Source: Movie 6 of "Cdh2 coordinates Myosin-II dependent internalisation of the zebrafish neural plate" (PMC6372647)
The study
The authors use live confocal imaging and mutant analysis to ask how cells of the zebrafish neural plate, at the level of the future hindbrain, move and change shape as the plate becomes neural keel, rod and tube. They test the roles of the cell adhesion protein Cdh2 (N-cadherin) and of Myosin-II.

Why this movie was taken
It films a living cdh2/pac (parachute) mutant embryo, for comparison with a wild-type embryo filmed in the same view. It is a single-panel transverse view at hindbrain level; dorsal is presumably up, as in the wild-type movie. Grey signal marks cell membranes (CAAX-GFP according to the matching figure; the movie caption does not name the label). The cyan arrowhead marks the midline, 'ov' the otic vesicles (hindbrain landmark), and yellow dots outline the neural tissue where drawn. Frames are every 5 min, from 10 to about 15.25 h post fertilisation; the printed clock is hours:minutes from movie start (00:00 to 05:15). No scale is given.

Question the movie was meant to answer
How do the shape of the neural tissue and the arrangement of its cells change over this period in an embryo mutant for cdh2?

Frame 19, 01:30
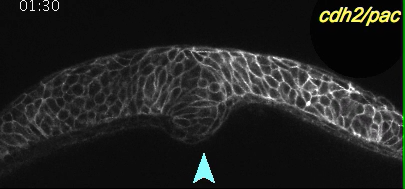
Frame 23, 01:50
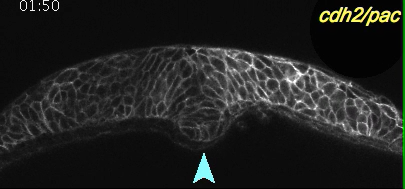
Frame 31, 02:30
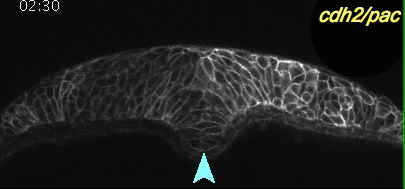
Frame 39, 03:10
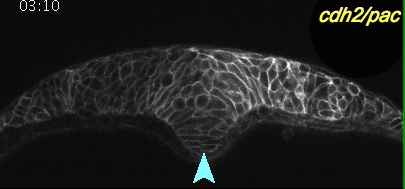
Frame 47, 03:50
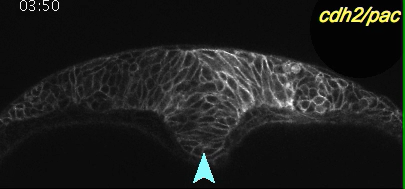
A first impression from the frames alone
A persistent encapsulated whorl: rounded core cells wrapped by curved, nested cells. Frames: by 02:05 to 02:30 curved profiles wrap a cluster of rounder cells. The arrangement lasts more than an hour while moving inward, and at about 03:10 to 03:15 some core cells look wedge-shaped around a common point, like a rosette. It loosens by 03:50 to 04:30. Established: N-cadherin mutants can form ectopic planes of apical junction proteins in the lateral neural plate. Inference: this could be a transient ectopic polarity centre, cells sorting by differential adhesion into core and shell, or a group balling up because it is compressed between converging tissue and the outer columns. No equally clear whorl is seen on the dim flank, so it may be sporadic or simply harder to see there.

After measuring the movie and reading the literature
A transient ball of cells in mutant brain
In one zebrafish embryo lacking the adhesion protein N-cadherin, on one of its two sides, a group of rounded cells near the edge of the future hindbrain is wrapped for about two hours by curved neighbouring cells before the area becomes upright columns; why it forms is untested.

First, what is missing: no 3D data, no second mutant filmed with membranes, no polarity or identity marker. Cause and dependence on Cdh2 are untested. The count is one full whorl, on 1 of 2 flanks of 1 mutant embryo, and none by eye on 2 flanks of 1 wild-type embryo.

Within that limit, the whorl is in the pixels. A group of rounded cells in the bright lateral plate becomes wrapped by layers of curved cells at about 02:05-02:25 and travels toward the midline with the tissue. An index of how far membranes run around a centre is higher there than elsewhere in lateral tissue in 5 of 5 tested frames from 26 to 38, sometimes narrowly, and in 7 of 12 from 26 to 59. It is also highest when averaged in a frame moving with each flank, 0.271 against 0.207 and 0.193. Against this, a smaller ring size gives 0 of 12 frames, the index is still high at frame 59 when the eye sees columns, and wild type reaches equal or higher values, including at its own bulbous plate edge. The index supports presence, not specificity.

The first description needs three corrections. The ball is sharp again at 03:55-04:25 and opens only at about 04:40, with identity judged by position. The dim flank has one smaller ring at 03:55-04:35. The single rosette-like episode, 03:10-03:25, follows one division seen in the core.

The region ends inside the outline the authors drew around neural tissue, as a fan of elongated cells. My preferred reading, about 40%, is that lateral plate that cannot interdigitate and converge rounds up for a while. An oblique cut through bent columns (30%) remains a close rival because cells enter and leave the plane. An ectopic polarity centre (15%) is less likely, since the shell is tangential and no focus persists, but it is not excluded without Pard3 or ZO-1.

Figs 5, 7 and S1, the movie legends and the text I read do not describe it. Rosettes in N-cadherin mutants are already known at later stages (PMC5994761), and a disordered junctional plane in the unconverged lateral plate is known too (PMC2791883). What is left as new is one earlier, tangential, transient example. The primary mutant papers were not read.

Deciding test: 3D stacks with Pard3, ZO-1 and laminin from 12 to 16 hpf in several mutants and siblings. A shell closed in all three axes would refute the section rival; a shared apical focus would favour the rosette rival.

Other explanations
(a) Oblique section through bent columns or a fold at the plate edge, no closed 3D ball: about 30%. For: single plane; cells enter and leave it at f40-48; wild type has arcs at its bulbous edge. Against: closed contour over many frames, inward travel, about 2 h. Untested: 3D.
(b) Early ectopic polarity centre, precursor of the known N-cadherin-mutant rosettes: about 15%. For: 1 wedge episode at f39-42; rosettes are documented later in N-cad mutants. Against: the shell is tangential, no focus lasts, the wedges follow a division, the region becomes columns by f60-64. Untested: Pard3, ZO-1.
(c) Core and shell of different identity (placode or crest in the plate, or adhesion sorting): about 10%. For: distinct shell, near the otic region. Against: the core ends inside the neural outline. Untested: markers.
(d) Imaging or display artefact: about 5%. Against: low saturation, continuity over frames.

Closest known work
Nearest: PMC5994761 (opened by keyword): N-Cad m117 neuroepithelial cells aggregate into numerous rosettes with apical ends around a miniature lumen, shown at 26 somites, crediting Lele 2002 and Malicki 2003. Same: loss of N-cadherin, abnormal rounded neural groups. Differs: later, radial, apical markers. LEFT AS NEW: one earlier example (12-14.5 hpf) with a tangential shell that disappears, without polarity markers.
PMC3623869 (opened by keyword): transplanted wild-type neural cells form cysts with central Pard3 and ZO-1; cites ectopic rosettes in Cdh2 mutants. Differs: transplants, later polarity.
PMC2791883 (opened by keyword): review; poorly ordered ectopic junctional plane in the non-converged lateral plate of N-cadherin mutants, possibly from defective interdigitation (Hong and Brewster 2006). Same place and mutant; a plane, not a ball.
PMC12509490 (opened by keyword): cdh2 fr7 surface oscillations; no transverse whorl in the passages returned.
Lele 2002, Malicki 2003 and Hong and Brewster 2006 were not found in the searches and not read, so earlier description is possible.

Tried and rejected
Automatic search, annulus 11-20 px: did not pick out the visible whorl, so its nulls were discarded. A hand-centred version returned no output, replaced by a check. Annulus 12-18 px: 0 of 12 frames exceed the best elsewhere for the right whorl. Using the index to claim absence in wild type: rejected, wild type gives equal or higher maxima. Using the index to time the end: rejected, it is still high at f59 after the whorl has opened. Using Movie 7 nuclei as a repeat: rejected, cell outlines are not labelled.

